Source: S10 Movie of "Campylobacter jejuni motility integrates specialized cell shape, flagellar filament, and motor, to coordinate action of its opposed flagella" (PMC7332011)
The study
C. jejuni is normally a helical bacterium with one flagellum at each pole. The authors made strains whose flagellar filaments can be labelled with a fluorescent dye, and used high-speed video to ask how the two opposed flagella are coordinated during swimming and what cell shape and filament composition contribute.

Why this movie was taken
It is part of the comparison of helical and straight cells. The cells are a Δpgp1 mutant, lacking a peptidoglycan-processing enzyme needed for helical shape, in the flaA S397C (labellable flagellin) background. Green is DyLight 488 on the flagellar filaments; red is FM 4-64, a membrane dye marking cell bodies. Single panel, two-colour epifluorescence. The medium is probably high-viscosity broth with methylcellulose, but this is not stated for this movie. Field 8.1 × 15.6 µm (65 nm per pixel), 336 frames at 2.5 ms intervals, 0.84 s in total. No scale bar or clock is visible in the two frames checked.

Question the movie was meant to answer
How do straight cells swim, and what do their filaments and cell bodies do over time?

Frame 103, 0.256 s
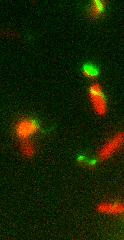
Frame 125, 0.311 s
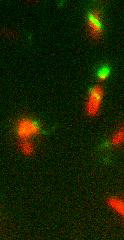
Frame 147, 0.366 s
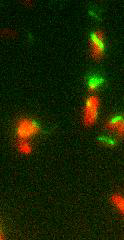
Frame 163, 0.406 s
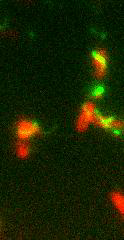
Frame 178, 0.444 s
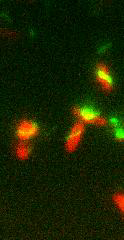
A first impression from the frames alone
Only the leading pole appears to reverse in both pauses, so the two motors seem to switch independently and the wrapped filament never frees itself. Seen: body stripes run rearward during runs. They run toward the leading pole at about 0.22-0.42 s and again at about 0.59-0.79 s, when speed falls to about 7-15 µm/s. The trailing filament kept sending rearward waves and never wrapped. Known: the study describes run-pause-run swimming in straight mutants, so the pause itself is expected. In helical cells, direction changes exchange the wrapped and trailing roles. Inference: if one shared signal reversed both motors, the trailing filament should also have reversed. Here one pole switched twice and the other did not switch visibly. The pauses were similar in length (about 0.2 s each) with a run of about 0.17 s between them. Two events are too few to claim regularity. A change of focus from one face of the coil to the other would flip stripe tilt but not travel direction, so focus drift cannot easily fake the reversal.

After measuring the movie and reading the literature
One pole reverses while the other keeps pushing
In one straight Campylobacter cell, in both of its two slow spells, the filament wrapped around the body turned its waves around while the filament at the other end kept pushing the same way and turned faster, so the two ends of a cell need not change direction together.

What this cannot show comes first. Body roll could not be measured, so motor directions are inferred from filament waves; no delta-cheY or many-cell test was run; and the count is one cell with two slow spells.

Straight (delta-pgp1) Campylobacter cells often slow down instead of turning round, because the wrapped filament fails to peel off. Does only the wrapped end reverse then, or both?

I straightened the longest-followed cell. In 2 of 2 slow spells, of about 0.20 and 0.19 s, the wrapped filament's stripes ran toward the leading pole; in the runs they ran rearward. The trailing filament sent waves rearward in all six epochs tested, its phase turning one way in every step of most epochs and 87% in one. The exception is f178-206, where a neighbour's filament spoils the measure. The trailing rate rose from about 50-60 Hz in runs to mostly 85-136 Hz in slow spells. The observation is confirmed.

A neighbour in steady running flipped neither filament. In S11 the same test detects trailing reversal in 2 of 2 backward runs, so it is not blind to it. S11 also shows opposite wave directions at the two poles: stripes frontward with trailing rearward (f173-196), and trailing toward the body with stripes rearward (f118-142, f258-312).

Some results cut against a simple reading. S11 stripes stay weakly rearward, or undecided, in backward runs, so stripes alone do not report the leading motor. The frontward-stripe state occurs in S11 at about 32 um/s, so it need not cause a pause. The neighbour's trailing filament turns at 78-89 Hz in an ordinary run, so a fast trailing filament is not diagnostic. Speed had partly recovered before the stripes turned back at f150-168.

Best reading, about 70%: the leading motor reversed and the trailing motor did not. A stalled leading motor with its coil carried by the body is the main rival, about 20%. 'Independent' is not shown: a shared signal with unequal sensitivity fits as well.

The paper reports the pause and the wrapped reversal, but Fig 2 draws both flagella CW. Fig 4, S3 Fig, S7 Fig and the response letters give no per-pole record. E. coli motors on one cell are known to switch with lags or lose coordination, so this is a new case of a known kind. Next: faster imaging with a body-roll marker, many cells, each pole scored, with delta-cheY and helical cells.

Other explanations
1. Leading motor stalled or hook locked, coil carried round by body counter-rotation: about 20%. For: gives frontward stripes; body roll unmeasured; S11 shows slow, carried-looking states of one filament (trailing at f118-142, at most about 27 Hz; wrapped at f258-312, 19-33 Hz). Against: those are much slower than the 67-78 Hz here; together with 95-135 Hz trailing it would need a trailing motor speed of about 165-210 Hz, against about 100 Hz reported in plain broth (inference). Even so, the two poles would be doing different things.

2. Trailing motor reversed too, with filament handedness flipped so waves look unchanged: about 3%. Against: rate ramps smoothly from 53 to about 100 Hz; the paper reports left-handed filaments throughout switching.

3. Undersampling, focus or neighbour artefact: about 2%. Against: rates below 200 Hz; a neighbour in the same field never flips.

4. Shared signal with unequal delay or sensitivity at the poles. Compatible with the best explanation and not separable from independence. A short lag is disfavoured, as trailing did not follow within about 0.2 s in 2 of 2 spells.

5. A trailing motor unable to switch in this cell: not excluded here. In S11 the trailing filament does reverse.

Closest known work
Nearest: PMC7332011 (opened; source). Same pauses and same wrapped-filament reversal. Left as new: a per-pole record showing the trailing filament does not reverse, whereas Fig 2 draws both as CW.

PMC7696710 (opened, passages; E. coli): two motors on one cell usually switch together with lags that grow with distance from the polar receptor array, and coordination is lost without CheZ or with constitutively active CheY. So uncoupled motors on one cell are a known kind; left as new is the two-pole, wrapped case.

PMC6158295 (opened, passages; Helicobacter suis): extended/wrapped modes, transitions of about 131 ms, one run with an active wrapped and an inactive extended bundle. In the passages read, no pole reversing while the other keeps turning.

Not opened: original Magnetospirillum papers on asymmetric rotation (known only through the papers above), PMC9021275, PMC5711944. The search was limited to open papers by title and abstract.

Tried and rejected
Intensity-threshold tracker lost the cell at contacts; rod template used instead. First trailing spectrum used too short a window; replaced by phase and longer-window tests. Body roll tried twice, from rod bend and from red asymmetry after bleed-through removal; both unusable. f178-206 trailing phase discarded. S8 kept only every second frame and S5 was seen only as an overview; neither serves as control. Dropped from the first report: the reading that S11 backward runs simply have both motors CW, since the stripes do not show it.

